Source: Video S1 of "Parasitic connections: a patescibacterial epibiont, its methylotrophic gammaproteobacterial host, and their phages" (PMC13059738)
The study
The authors collected water from a brook and a pond near Paris, added 100 mM methanol, and further enriched the cultures in modified nitrate mineral salts medium, which favours methylotrophic bacteria. They examined the enrichments by microscopy and sequenced sorted cells. Patescibacteriota are a phylum of very small bacteria, few of which have been cultured.

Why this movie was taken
It is part of the basic light-microscopy description of the enriched cells. Living, unstained cells are filmed; the paper's method for living cells is phase contrast with a 100x oil-immersion objective and a colour camera. There are no fluorescent markers; grey levels are optical contrast only. Single panel, with the printed name Strigamonas methylophilicida and author and website credits. The initial enrichments contained many other bacteria, and no individual cell is labelled in the frames seen. No scale bar or clock is visible, and the sample site, exact culture stage and playback speed are not stated. The first and last frames differ in brightness and field content; whether there are several clips or a fade is not stated.

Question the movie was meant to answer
What do the living cells in this enrichment look like, how do they move, and how are cells of different sizes arranged relative to one another?

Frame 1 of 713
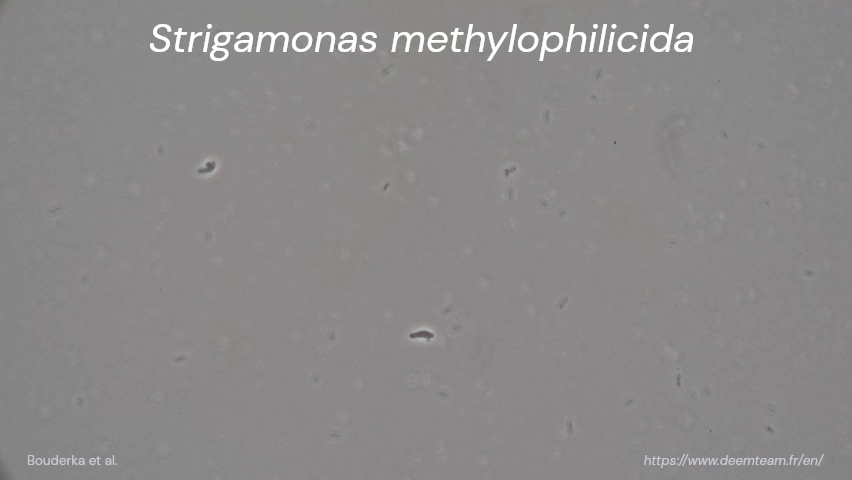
The culture is a small food web built on methanol. From other work, methylotrophic bacteria oxidise methanol to formaldehyde and then route its carbon into biomass or burn it for energy, while nitrate in this medium can supply nitrogen. Most known Patescibacteriota have tiny cells and reduced genomes that lack many biosynthetic pathways, so they probably depend on other bacteria. Several live attached to a host's surface, often with type IV pili implicated in attachment, and the relationship ranges from tolerated epibiont to lethal parasite or predator. The printed name, "methylophilicida", suggests killing of methylotrophs, but nothing in this frame shows a death.

The living cells are sparse and mostly separate, as short rods and smaller specks suspended at different depths, many of them out of focus. Two larger, denser bodies stand out with phase halos: one is bent, the other elongated with an uneven outline. A smaller irregular pair or cluster lies close to a separate rod. These could be hosts carrying small cells, dividing cells or chance clumps, and size alone cannot identify a patescibacterium in a mixed enrichment. One frame cannot show motility. The test is whether small and large cells keep moving together, which would support attachment, or drift apart as independent swimmers or particles in Brownian motion.

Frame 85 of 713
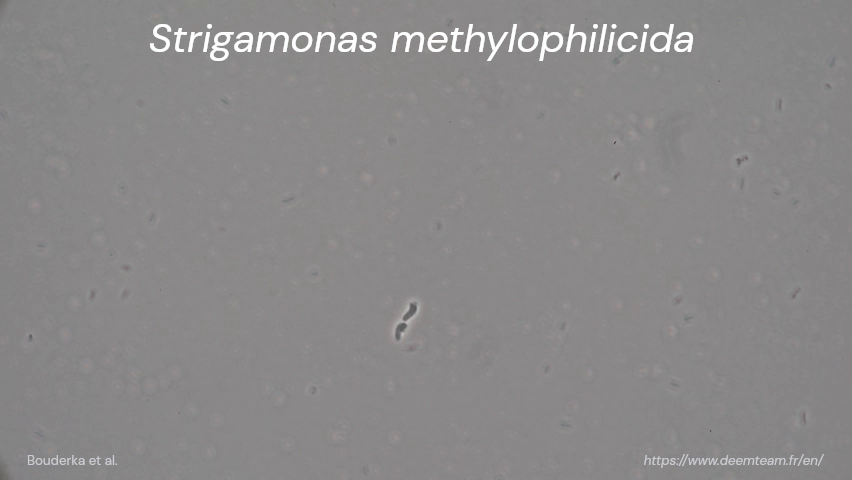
The two larger bodies travel and rotate independently and come together, probably by flagellar swimming. The surrounding rods and the small cluster shift almost as one fixed pattern, so the field of view was moved. Against that pattern the large bodies take different, converging paths of roughly ten body lengths each, which a shared flow or Brownian motion would not easily explain. They pass close side by side, then lie nearly end to end. This could be an encounter, adhesion or simple overlap at different depths, and it is too brief to call binding.

Both large bodies carry a small knob near one end. It juts from one side, disappears and returns on the other as the body turns, and stays with its carrier all the way. That favours small cells attached to larger, motile hosts over chance neighbours, although deformed or dividing cells remain possible. The thin rod beside the pair stays put, so it is not being carried. I earlier described the small cells as suspended, but many are probably held at the glass, so the cluster and rod staying together says little about attachment.

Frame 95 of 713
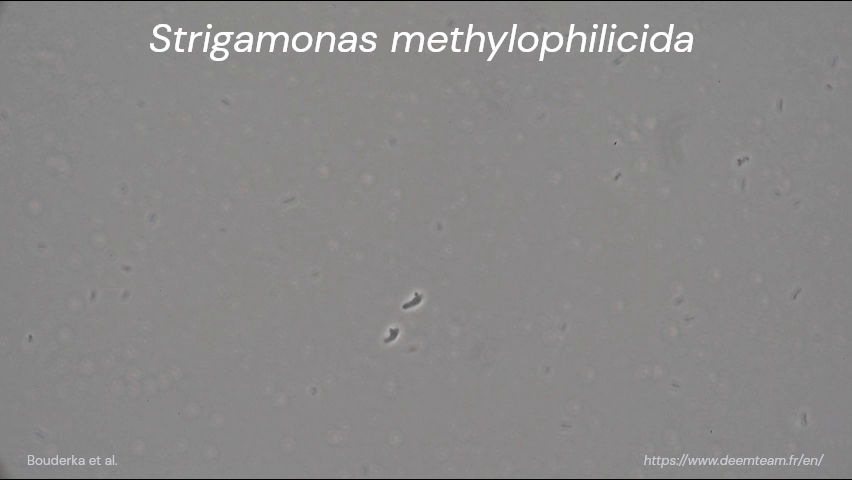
The two motile bodies separate within a few frames, so their end-to-end meeting was a brief encounter or an overlap at different depths, not stable adhesion. Each also turns as it leaves, while the thin rod beside them stays in place, which again fits self-propelled swimming, probably flagellar, although no flagella are resolved.

Both bodies come out of the meeting with their projections. One carries a small rounded knob near one end, and the other has a lobed end. Their outlines change as they turn, as expected if small attached cells roll into and out of profile, and no knob has passed from one body to the other. This strengthens the case for hosts carrying small epibionts, but budding or a deformed cell could look similar, and neither partner can be identified.

After separating, everything appears motionless, including the small cells. This is probably a held frame, so it does not show that swimming stopped.

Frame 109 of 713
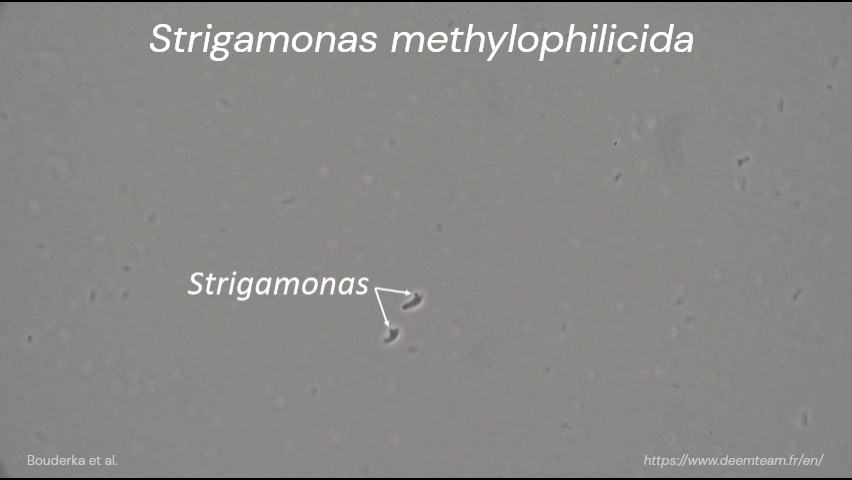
The cells have not changed since the last note. Both bodies and the surrounding rods keep exactly the same positions and outlines, which supports a held frame and says nothing about swimming.

What is new is the authors' identification of *Strigamonas*. Their arrows end at the small knob on one body and at the lobed end of the other, so the projections themselves are probably *Strigamonas* cells sitting on larger bacteria. The arrows could instead mean the whole bodies, but their tips fit the knobs better. This updates my earlier remark that neither partner could be identified, and makes budding or deformation less likely.

If so, each larger cell is a host, probably a methylotroph, that still swims while carrying its epibiont. Most known Patescibacteriota lack flagella, so the host probably supplies the propulsion while the small cell draws nutrients through close contact. Neither feeding nor host death is visible here.

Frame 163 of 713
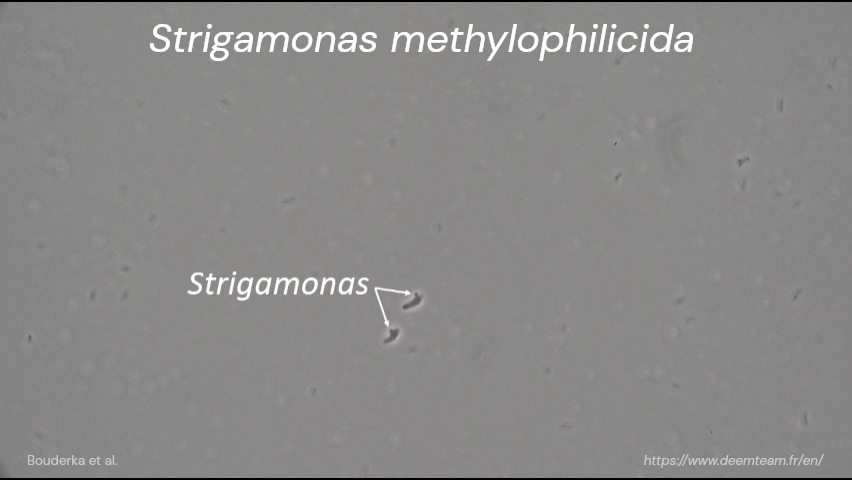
The cells show no new behaviour over this interval. The two swimmers keep the same positions, orientations and knobs, and so do the small surrounding cells. Even the blurred cells out of the focal plane stay put, although live bacteria this small, if free in the water, should jitter by Brownian motion. Everything being still at once therefore fits a held frame better than a pause in swimming, and the slight changes in faint background detail are no more than image noise. The long hold adds nothing on how durable the attachment is.

One refinement to my first note: "methylophilicida" probably means killer of *Methylophilus* or its relatives, a narrower group than methylotrophs in general. The larger cells could belong to that group, but their shape cannot establish it. When motion resumes, the useful test is whether each marked knob stays with its swimming carrier through further turns.

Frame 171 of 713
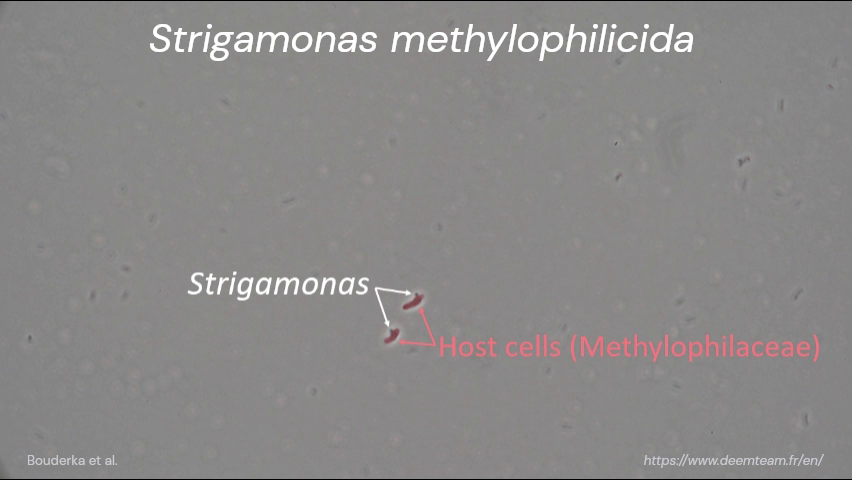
The cells themselves do not change, because the picture is still held. What is new is the authors' identification of the larger bodies as hosts from the Methylophilaceae, the family that includes *Methylophilus*. This supports my reading of the name and makes the arrows to the knobs much more likely to mean small *Strigamonas* cells attached to larger bacteria. The shading over the main bodies is an annotation and not a stain, so it adds no independent evidence of identity; the family name probably rests on sequencing.

From other work, many Methylophilaceae live on methanol or methylamine and assimilate formaldehyde through the ribulose monophosphate cycle. If so here, methanol carbon enters the host first, and *Strigamonas* probably obtains ready-made metabolites through cell contact. Both labelled hosts swam before the hold, so carrying an epibiont had not yet stopped their motility. Killing, if it occurs, is not visible here.

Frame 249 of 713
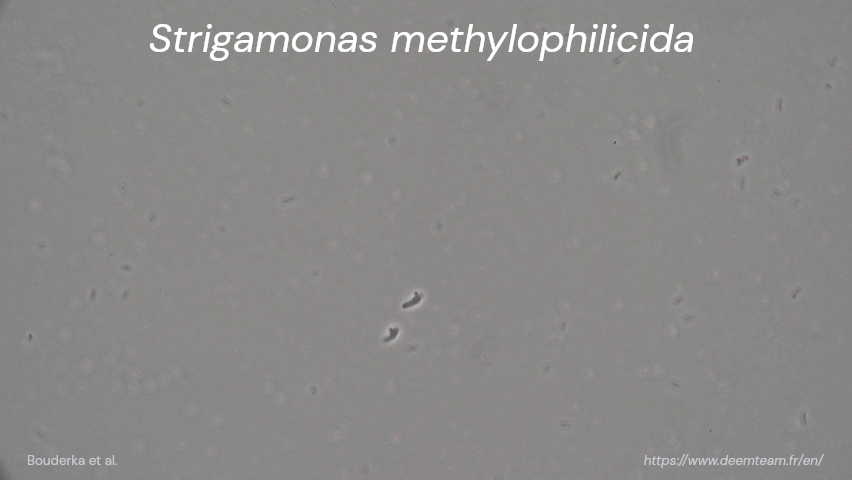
The hosts and their epibionts show no new behaviour: both pairs keep the same positions and orientations, and so do the surrounding rods, so the picture is still held or has only just been released. The stillness says nothing about swimming or about how long attachment lasts.

With the annotation gone, the bare cells show the arrangement more clearly. Each knob is small compared with its carrier and sits to one side near an end, and the authors' shading had covered the host body but left the knob out. This settles my earlier doubt about the arrows: the authors mean the knobs as *Strigamonas*. The hosts remain dense in phase contrast, with no obvious loss of contents, so neither shows lysis at this moment. If *Strigamonas* does kill Methylophilaceae, these are probably earlier stages of contact, or infections that have not yet emptied the host, but one held moment cannot tell which.

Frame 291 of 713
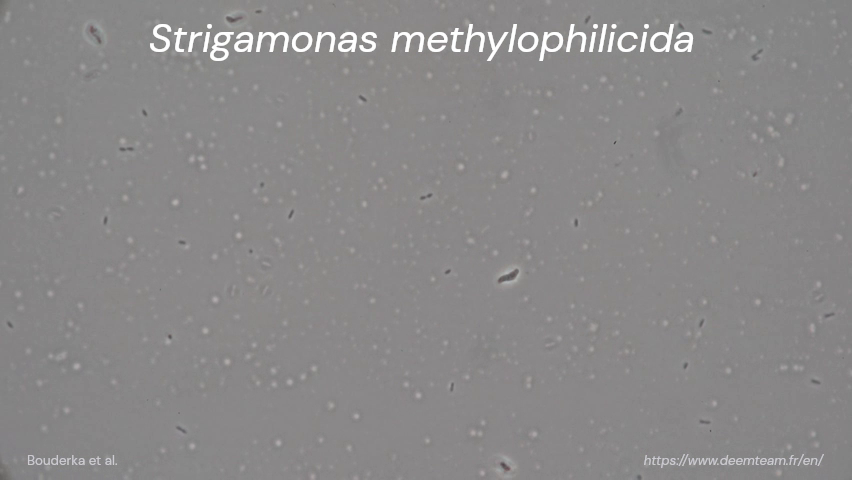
The hosts are swimming again and carry their epibionts with them, which is the test I had been waiting for. The lower host turns repeatedly and moves steadily away, and its knob stays near the same end through several orientations. The upper host's knob vanishes and returns several times, on alternate sides of the same end. Chance neighbours would have been left behind, so firm attachment to rolling bodies is now the best reading for both pairs. Over the last few frames the upper knob shows only as an uneven outline, probably because it has rolled out of profile again.

Against the surrounding rods, the upper host curves one way and then back with its knobbed end trailing, then nearly stops while its body swings round. This fits active swimming, probably flagellar, with reorientation between runs. Whether the epibiont's drag alters steering is unknown.

The rods and bright specks sharpen through refocusing, not growth. Some rods now appear as end-to-end pairs, probably dividing cells. Neither host visibly lyses.

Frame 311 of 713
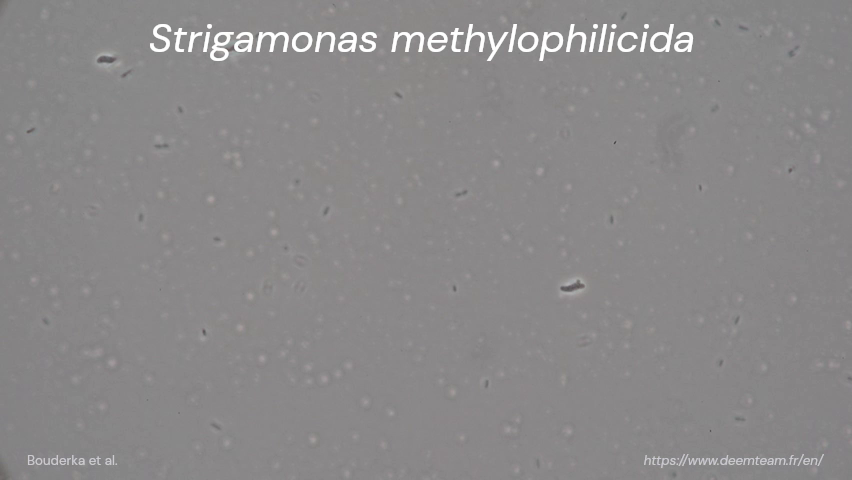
The epibiont stays with its swimming host, which settles a doubt from my last note. The upper host's knob, which had become indistinct, is clear again at the same end after further turns, so it was hidden by rolling and had not detached. The host rocks from side to side but still advances slightly more than a body length past the stationary rods. The knobbed end now leads, where before it trailed, so this host can swim with either pole forward. Many bacteria with polar flagella reverse in this way, though no flagella are resolved here.

The lower host swims out of view. A third large cell turns and moves against the rods, so it is also motile. A small bump comes and goes on its flank, so it may carry an epibiont too, although nothing labels it.

A small, free rod darts almost straight through the field, several times faster than the upper host's net progress. The carried epibiont could slow its host through drag or metabolic cost, but the rod may be another species, so this is not a controlled comparison. The upper host remains dense, without visible lysis.

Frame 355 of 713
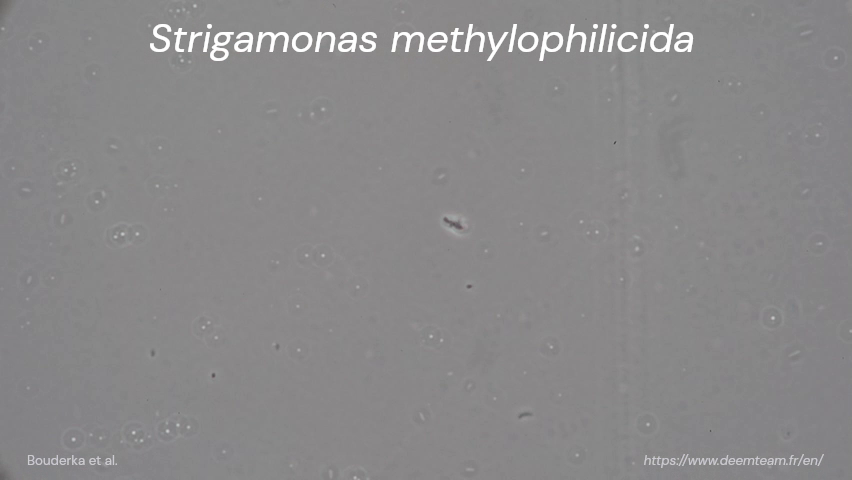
The host keeps swimming until the field changes, carrying its epibiont through nearly three more body lengths with the knobbed end still leading. The knob vanishes and returns repeatedly at that end, and it stands out again just before the field changes, so the epibiont is not lost. Near the end, the small rods blur while the host stays sharp, so it is probably swimming above or below their plane. This supports my idea that they are held near the glass while the host moves freely.

The third large cell continues turning and moves away, and the bump on its flank becomes clear at times, so it probably carries an epibiont too. A fourth travels steadily past the rods as a smooth crescent with no epibiont resolved. Motility is therefore common among the large cells, apparently with or without an epibiont. A small free rod swims faster than the host and bends its path.

The last frame is almost certainly a new field, so the missing cells did not die or leave. Its large central cell has a jagged outline with several bumps, possibly more than one epibiont, or a dividing or damaged cell.

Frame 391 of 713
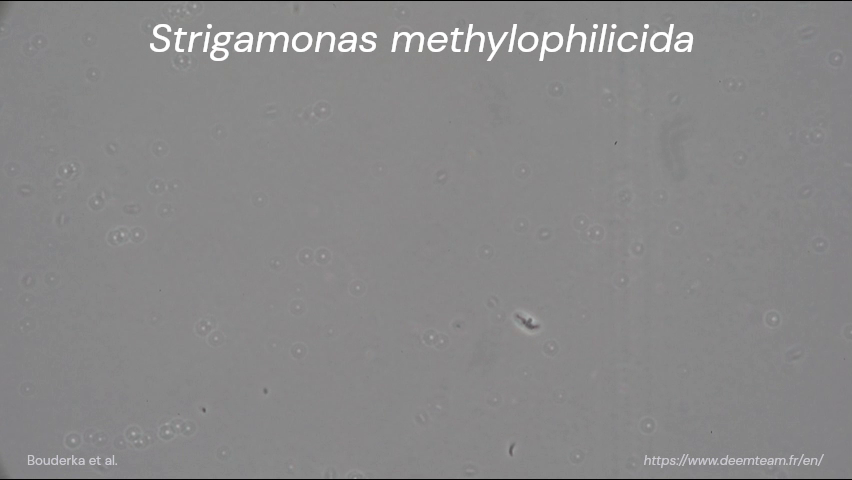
The host in this new field is swimming with an attached cell, probably *Strigamonas*, on its flank. It covers roughly five body lengths on a nearly straight path, and a knob slightly nearer its leading end stands out, disappears and returns every few frames. That fits a body rolling as its flagella, not resolved here, drive it forward, and makes temporary damage or a chance neighbour less likely. The jagged outline I noted at first comes partly from this knob; a second epibiont cannot be excluded.

Not all of this movement is propulsion. Several small free cells and a curved cell shift together, slowly, past the stationary specks, which suggests gentle flow or settling in the suspension. The host travels about three times as far and at an angle to that drift, and roughly four of its body lengths remain once the drift is taken off, so it is swimming actively. The curved cell also turns, but its net displacement could be mostly flow. The host stays dense, without visible lysis, so carrying an epibiont has again not stopped motility.

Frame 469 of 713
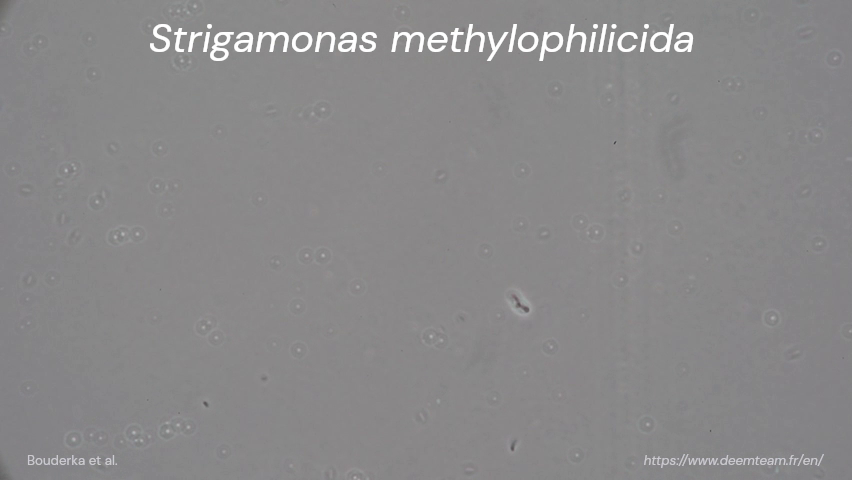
The authors' arrow now identifies the flank knob as *Strigamonas*, which confirms my reading of this pair. The epibiont sits close to mid-body. In the first field the knobs were near cell ends, so attachment does not seem confined to the host's poles.

Everything is still while the arrow is shown, in a held frame. When the cells move again, the clip has stepped back: the host reappears about two body lengths behind its labelled position and repeats the last part of the same run, with the small cells around it also back where they were. The host has therefore not retreated, and this stretch is not new swimming.

In this replay the body sometimes looks kinked, with one thicker, rounded end and no distinct knob. These views precede the labelled pose, in which *Strigamonas* is plainly attached, so the knob is hidden when the rolling host carries it over or under the body, and it has not been lost. The host remains dense, without visible lysis.

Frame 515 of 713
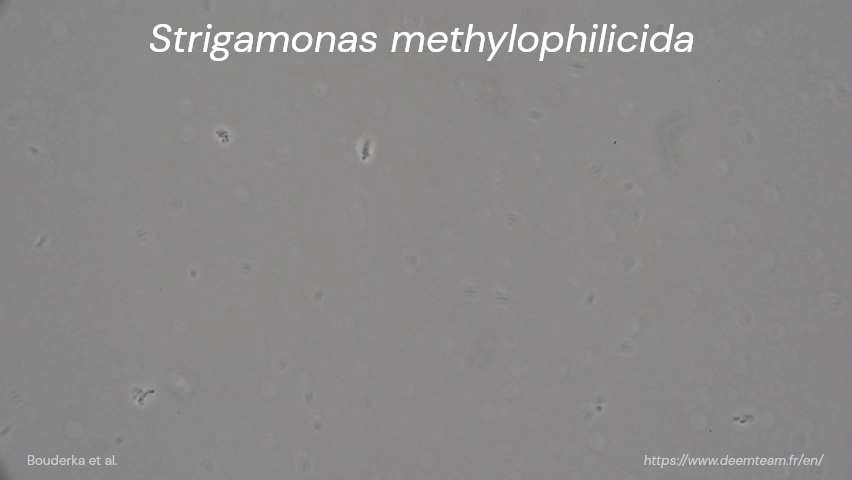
The host swims steadily out of the field, still carrying a cell on its flank that is probably *Strigamonas*. After the replay reaches the labelled position, the host covers roughly six further body lengths on a nearly straight course, while small free cells drift roughly the same way only about a fifth to a quarter as far. Swimming, probably flagellar, therefore supplies most of the movement. The side bump juts from one flank, vanishes and returns on the other, again and again until the host leaves, as expected of a firmly attached cell on a rolling body. The host shows no visible lysis.

A second large cell enters, swims in with its bumpy end ahead, then backs away against the drift with that end trailing. It is motile and can probably reverse without turning round. The bump may be another epibiont, but it is unlabelled and the cell also bends.

The last frame is a new field, so its changed cells are not an outcome of the swim. Several large bodies look lobed or branched, as if made of several cells. They could be hosts bearing multiple epibionts, dividing cells, aggregates or damaged hosts; whether their parts move together will help separate these.

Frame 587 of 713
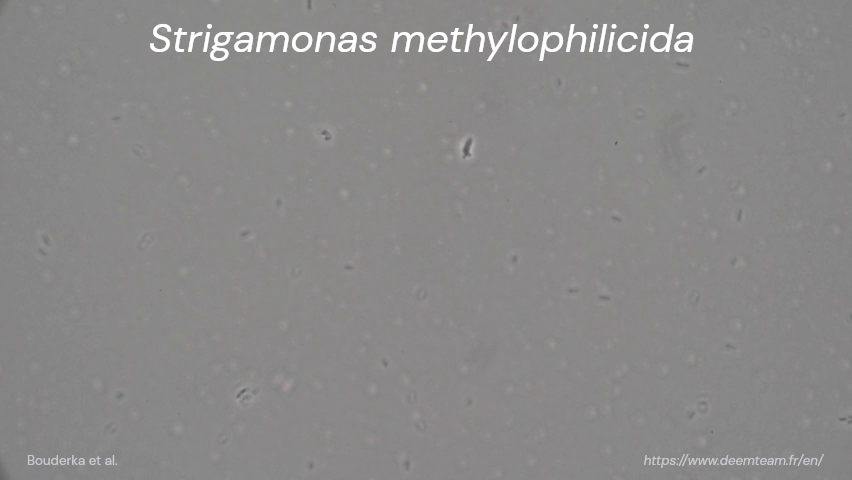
The large cells in this field show no net swimming: hosts, clumps and small rods keep their spacing while all shift together by the same amount, even cells at different depths, as expected if the stage moved. The central large cell is probably a host, and it is not at rest. Until the picture is held near the end of this interval, its body swings by about fifteen degrees and back roughly every 15 frames, and bumps near its narrowed end swap sides at the same pace. Such regular turning in place is unlike Brownian jostling. It fits a cell lightly tethered to the glass whose flagella, not resolved here, still turn it. At moments bumps stand out on both flanks at once, just short of the tip, so it probably carries two or more *Strigamonas* cells, though this one is not labelled. It stays dense, without visible lysis.

The nearby lobed clump also stays together, but because nothing in it moves independently, this cannot separate epibionts from an aggregate. Rods sharpen through refocusing, not growth.

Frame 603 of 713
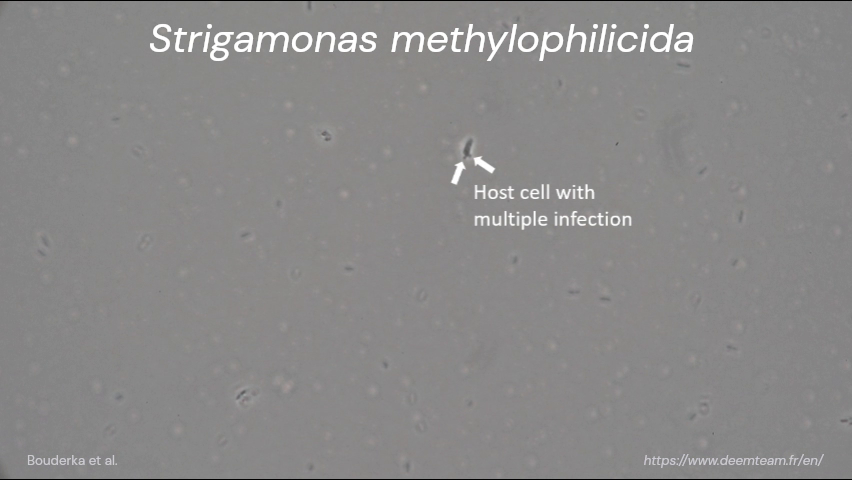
The large central cell is now identified by the authors as a host with multiple infection, and their two arrows converge on either side of its narrowed, bumpy end. This confirms that the bumps are *Strigamonas*, with at least two probably attached close together at one end. They could have attached separately, perhaps at a favoured site, or one attached cell could have divided and left its daughter beside it. The frames cannot separate these, because neither attachment nor division is seen.

The word "infection" shows that the authors treat the association as parasitic, although the movie has not yet shown harm. The host remains dense, without visible lysis. Before the hold it was turning regularly in place, so its motor was probably still working; adhesion to the glass explains the missing progress more simply than parasite load, which remains possible.

The host and surrounding cells hold their positions in a held frame, so this adds nothing about motility. The nearby lobed clump is unmarked and remains unidentified.

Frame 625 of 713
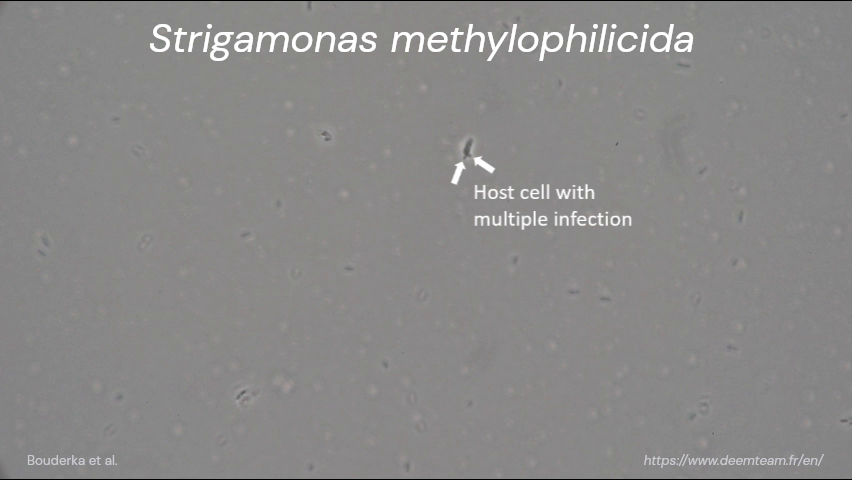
The multiply infected host and its attached *Strigamonas* show no new behaviour. The host keeps the same tilt and the same narrowed, bumpy end, and the free rods around it keep their positions, so the picture is still held. A few blurred rods look slightly different by the end, but no more than image noise could produce. The stillness therefore says nothing about this host's motility, nor about how long its parasites stay attached.

The held view does still show the host as dense and compact despite carrying probably two or more cells at one end. Multiple attachment has therefore not visibly emptied it at this moment, although phase contrast cannot tell whether its membrane is intact or its metabolism is still active. When movement resumes, the useful test is whether the regular turning in place continues, with the bumps carried round, or whether the host breaks free and swims.

